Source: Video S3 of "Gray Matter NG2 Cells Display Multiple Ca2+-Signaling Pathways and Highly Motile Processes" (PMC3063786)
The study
The authors examine NG2 cells, a type of glial cell that receives synaptic input from neurons, in brain slices from young mice (postnatal day 7-15). They test how calcium signals arise in these cells and study the structure and behaviour of their long, thin processes.

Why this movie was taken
It is one of two time-lapse videos of NG2 cell processes in living tissue. A single NG2 cell in an acute hippocampal slice, identified by EYFP knocked into the NG2 gene, was filled through a patch pipette with the red dye Alexa-594, which marks the cell interior; the image is shown in false colour, brighter meaning more dye signal. The processes of these cells carry swellings called varicosities. Single panel, no treatment, 35 °C, two-photon imaging. Each frame is a maximum projection. Settings are given only as similar to the companion video: 20 planes every 34 s, field about 16 x 14 x 5 µm. Exact interval and total duration are not stated for this file; no clock or scale bar is visible.

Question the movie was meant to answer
Do the processes of an NG2 cell, and the swellings on them, change in shape or position over minutes, and if so how?

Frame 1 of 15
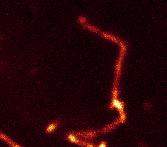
An NG2 cell explores the hippocampal neuropil with long, thin processes strung with varicosities. In gray matter, neurons form true synapses onto these glia, and glutamate released there depolarises the membrane and can raise calcium. Where a process lies, and where its swellings sit, therefore probably affects which axons it contacts and how locally it handles those signals. Alexa-594 diffuses freely in the cytosol, so in processes near the resolution limit brightness mainly reports local cytoplasmic volume, not calcium or any particular protein.

At the start, one process makes several sharp bends, probably steering around neighbouring unlabelled axons, dendrites and glia, and ends in a slightly thickened tip. The dim shaft holds little cytoplasm, whereas a large varicosity partway along it, with a small bulge on one flank, holds much more. Smaller swellings lie nearby and at an apparent hairpin, which in projection could instead be a branch point or two overlapping processes. A separate bright body may be another varicosity of this cell, joined by a neck too thin or too far out of the imaged volume to see.

A single frame cannot show whether this is a fixed scaffold or a moment in continual remodelling. The movie tests whether the tip extends or retracts, and whether varicosities stay put, reshape or travel along the shaft.

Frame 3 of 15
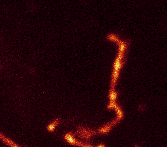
The NG2 cell is pulling this process back while redistributing cytoplasm along it, so the arbor is not a fixed scaffold. The tip retraces its own path by about 3.4 µm, scaled from the approximate field size, roughly 2.2 µm in the first step and 1.2 µm in the second, and ends just beyond the distal bend. The bend itself hardly moves, probably held by adhesions or the surrounding neuropil. A tip sinking out of the imaged depth could also look shorter, but the shaft behind it brightens while total dye along the process changes little, which fits withdrawn cytoplasm being taken up there.

The large varicosity first elongates along the shaft, its centre shifting slightly tipward, while a small swelling forms proximal to the lower bend. It then shrinks, exposing the flank bulge as a small side protrusion that stays put, and a new swelling appears midway along the distal shaft. The shaft gains more dye than the tip segment loses, so the shrinking varicosity probably contributes too, although no transfer between swellings is resolved. Varicosities here therefore look like mobile, reshaping volumes. Actin turnover, which underlies process motility in cultured oligodendrocyte progenitors (PMC9151716), probably drives the retraction, though it is not labelled.

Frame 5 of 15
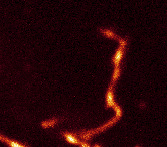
The NG2 cell's process has switched from withdrawal to advance: its tip regrows by roughly 1 µm, mostly in the first step, and ends in a faint tapered point. The distal bend stays nearly fixed, so the leading segment lengthens beyond it. The earlier retraction was therefore no lasting withdrawal; the tip probably samples nearby neuropil through shifting actin assembly and disassembly.

Behind it, the mid-shaft swelling resolves into two. The proximal lobe is brighter at first, then dims while the distal one, nearer the bend, brightens, suggesting cytoplasm moved tipward between them, although independent swelling and shrinking would look similar. The older large varicosity refills and elongates toward its flank protrusion, which becomes hard to distinguish. The swelling proximal to the lower bend flattens into smooth shaft, whereas the one at the hairpin persists and grows. Varicosities are thus not equally stable: some dissolve within a frame or two, while others keep their place as their volume changes.

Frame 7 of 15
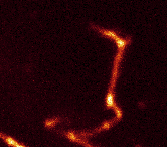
The NG2 cell appears to be shifting cytoplasm along this process as a travelling varicosity while its tip advances. The distal mid-shaft swelling disappears just as a compact swelling of similar brightness forms at the distal bend, about 1.4 µm tipward, within one step; the dye lost from the shaft roughly matches the gain at the bend. A faint nub begins to show on the bend's outer side and brightens in the next step, perhaps a new side protrusion. In that step dye also fills the segment beyond the bend and the tip extends by about 0.5 µm, after about 0.2 µm in the first. This order favours movement over independent swelling, though collapse and refilling remain possible. Arriving cytoplasm may feed the extension, with actin probably driving the tip.

The proximal mid-shaft lobe flattens without visibly moving, while the large varicosity compacts in place, so the travel is not slice drift. A swelling condenses again proximal to the lower bend as the hairpin one dims, perhaps by exchange. A faint strand now joins the hairpin to the isolated body, so the body probably belongs to this arbor and the hairpin may be a branch point or a crossing. On the neighbouring process dye also redistributes, but the field edge cuts its swelling off, so travel there cannot be judged.

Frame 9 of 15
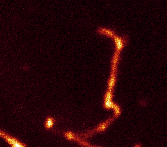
The NG2 cell reverses again: the tip withdraws by about 0.7 µm over the two steps, more of it in the second, and its faint taper becomes a blunt end. The swelling just beyond the distal bend vanishes as the bend's varicosity enlarges, so cytoplasm probably drains back from the leading segment. In the next step that varicosity stretches tipward, and the outer nub dims by about a third but persists as a short stub, so it is probably a real side protrusion rather than a passing flicker.

Meanwhile the large varicosity first spreads both along the distal shaft and into the lower bend; then a small separate swelling appears about 2 µm tipward, joined by a thin neck. One reading is that the persistent varicosity sheds a packet of cytoplasm, but it holds nearly as much dye afterwards and no packet is seen crossing the gap, so local filling of the shaft is equally possible.

The isolated body rounds up and brightens, by condensing or by moving more fully into the imaged depth; the faint strand between it and the hairpin is still visible. Reversal without net growth suggests probing rather than directed extension.

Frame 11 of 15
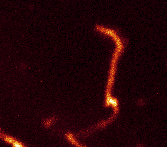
The NG2 cell's process shifts cytoplasm in both directions while its tip advances by about 0.4 µm, all in the first step, and then holds. The distal bend's varicosity shrinks as the leading segment fills, then both even out into smooth shaft, consistent with tipward flow that accompanies only a small extension. The stub on the bend's outer side remains.

The mid-shaft swelling vanishes in one step as the large varicosity compacts. It may have rejoined that varicosity or spread along the shaft, but it does not travel on intact. In the next step, the large varicosity shifts roughly 0.4 µm toward the lower bend, re-exposing the stationary flank protrusion. Its contents can therefore move proximally past a fixed membrane landmark, and mobility is not simply outward.

The segment proximal to the lower bend loses its swelling and about half its brightness in a single step, and the isolated body fades over both steps. Local emptying is possible, but their joint dimming could also mean they are leaving the imaged depth, while the distal shaft stays bright and sharp.

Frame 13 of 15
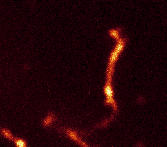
The NG2 cell withdraws this tip again, by a little over 1 µm, nearly all in the first step; it then holds almost still as a rounded bulb. Swellings form at the tip and distal bend as it shortens. In the next step the tip bulb dims and the bend's swelling spreads over about 1 µm of the shaft just proximal to it. The leading segment loses about half its dye while the bend and shaft gain, which suggests cytoplasm displaced by the retraction drains proximally as a travelling bulge, although local swelling could look similar.

The large varicosity moves the opposite way. It first spreads along the shaft and into the lower bend, then compacts roughly 0.8 µm tipward, leaving the flank protrusion behind and the lower bend thinner. Having now crossed that landmark in both directions, it behaves as a mobile volume rather than a fixed compartment, and its movement need not follow the tip's.

The isolated body brightens again while the segment proximal to the lower bend keeps dimming, weakening my suggestion that both were leaving the imaged depth. With that segment faint, the strand from the neighbouring segment to the body stands out as a straight continuation, so the body more likely belongs to that branch, and the apparent hairpin is probably a branch point or crossing.

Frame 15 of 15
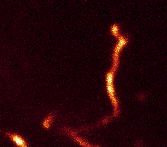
The NG2 cell gathers the cytoplasm that had drained behind the distal bend into a compact varicosity roughly 0.7 µm farther proximally, while the bend dims; this packet is briefly the brightest part of the process, as the large varicosity dims and stretches. One step later that swelling is gone, the bend has refilled, and the large varicosity has extended tipward to form a long double-peaked body. The packet may have split, or joined the large varicosity after travelling about 2 µm, but sampling is too coarse to tell. The flank protrusion is lost in a smooth contour and the sharp kink beside it opens into a gentle curve, so this landmark was persistent but probably not permanent. On the neighbouring process, one of two swellings disappears while the other brightens and elongates, possibly by merging.

The tip does not grow: its distance from the distal bend stays near 1.9 µm, and its small shift in the last step is shared by the bend and by a separate structure nearby, so it is mostly tissue drift. It has never recovered the initial withdrawal. Overall, varicosities move both ways, change shape, appear and dissolve within single steps, while the distal bend largely holds. Any local signalling compartments they form would therefore probably be transient. The motor remains unknown: actin is a guess, and calcium was not measured here.

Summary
NG2 cell processes are thin, dynamic tubes that continually redistribute cytoplasm within the neuropil. No clock is given. At one 34 s stack per frame the movie would last about 8 min; the companion video has the same number of frames but a stated total of 330 s, which would mean about 24 s per frame and 5.5 min, so rates are uncertain.

Measured from the distal bend, the tip withdrew by about 3.4 µm in frames 1-3, regrew by about 1.5 µm through frame 7, lost 0.7 µm by frame 9, regained 0.4 µm by frame 11, then lost a little over 1 µm by frame 13. It then held its length, about 3.3 µm shorter than at the start. It therefore probes, with no net growth here.

Varicosities behaved as mobile volumes. Mid-shaft swellings appeared by frame 3, and one apparently reached the distal bend by frames 5-7. The large varicosity compacted proximally by frame 11, then moved tipward and elongated by frame 15. Displayed dye summed from the tip to just past the large varicosity stayed within about 10% while its distribution changed several-fold, which fits redistribution.

The whole field drifts by about 0.5-1 µm, partly in the tipward direction of the distal shaft, as separate faint structures show. Drift cannot explain tip length relative to the bend, or varicosities moving oppositely. Actin or motor involvement is a guess.

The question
Yes: the process and its varicosities both change over minutes. The tip retracts and extends (retraction in frames 1-3, 7-9, 11-12; extension in 3-7, 9-10), mostly along a retained path. Varicosities elongate, compact, appear, dissolve and shift along the shaft in either direction (frames 5-7, 9-11, 13-15).

The movie answers clearly that shape and position change, but only partly how. Several swellings vanish and reappear 1-2 µm away between frames, so true travel cannot always be told from local emptying and refilling. One cell, an uncertain interval and projected depth limit speeds and generality. Function, including effects on calcium signals, is not tested.

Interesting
1. The large varicosity passes a small flank protrusion in both directions (frames 9-13). Cytoplasm or organelles may slide past an anchored membrane site, perhaps a contact with an axon. Moderately sure of the movement; the contact is a guess. Test: faster imaging with mitochondrial and membrane labels plus a presynaptic marker.

2. Swellings form behind the tip as it shortens (frames 1-3, 11-13), as if withdrawn cytoplasm is stored in varicosities. In both episodes the tip segment loses dye as the bend and shaft gain it, with total signal nearly constant; in frames 1-3 the shrinking large varicosity probably contributes too. Moderately sure of the timing, unsure of the cause. Test: volumetric dye measurement with known display scaling, repeated with actin or myosin inhibitors.

3. The segment proximal to the large varicosity loses about half its brightness in one step (frames 9-10) and stays dim, while the distal shaft stays bright. A narrowing neck could isolate distal calcium and synaptic signals from the soma. Low confidence, since an abrupt drop may mean this segment moved out of the imaged depth. Test: deeper stacks, and photobleaching recovery across the segment.

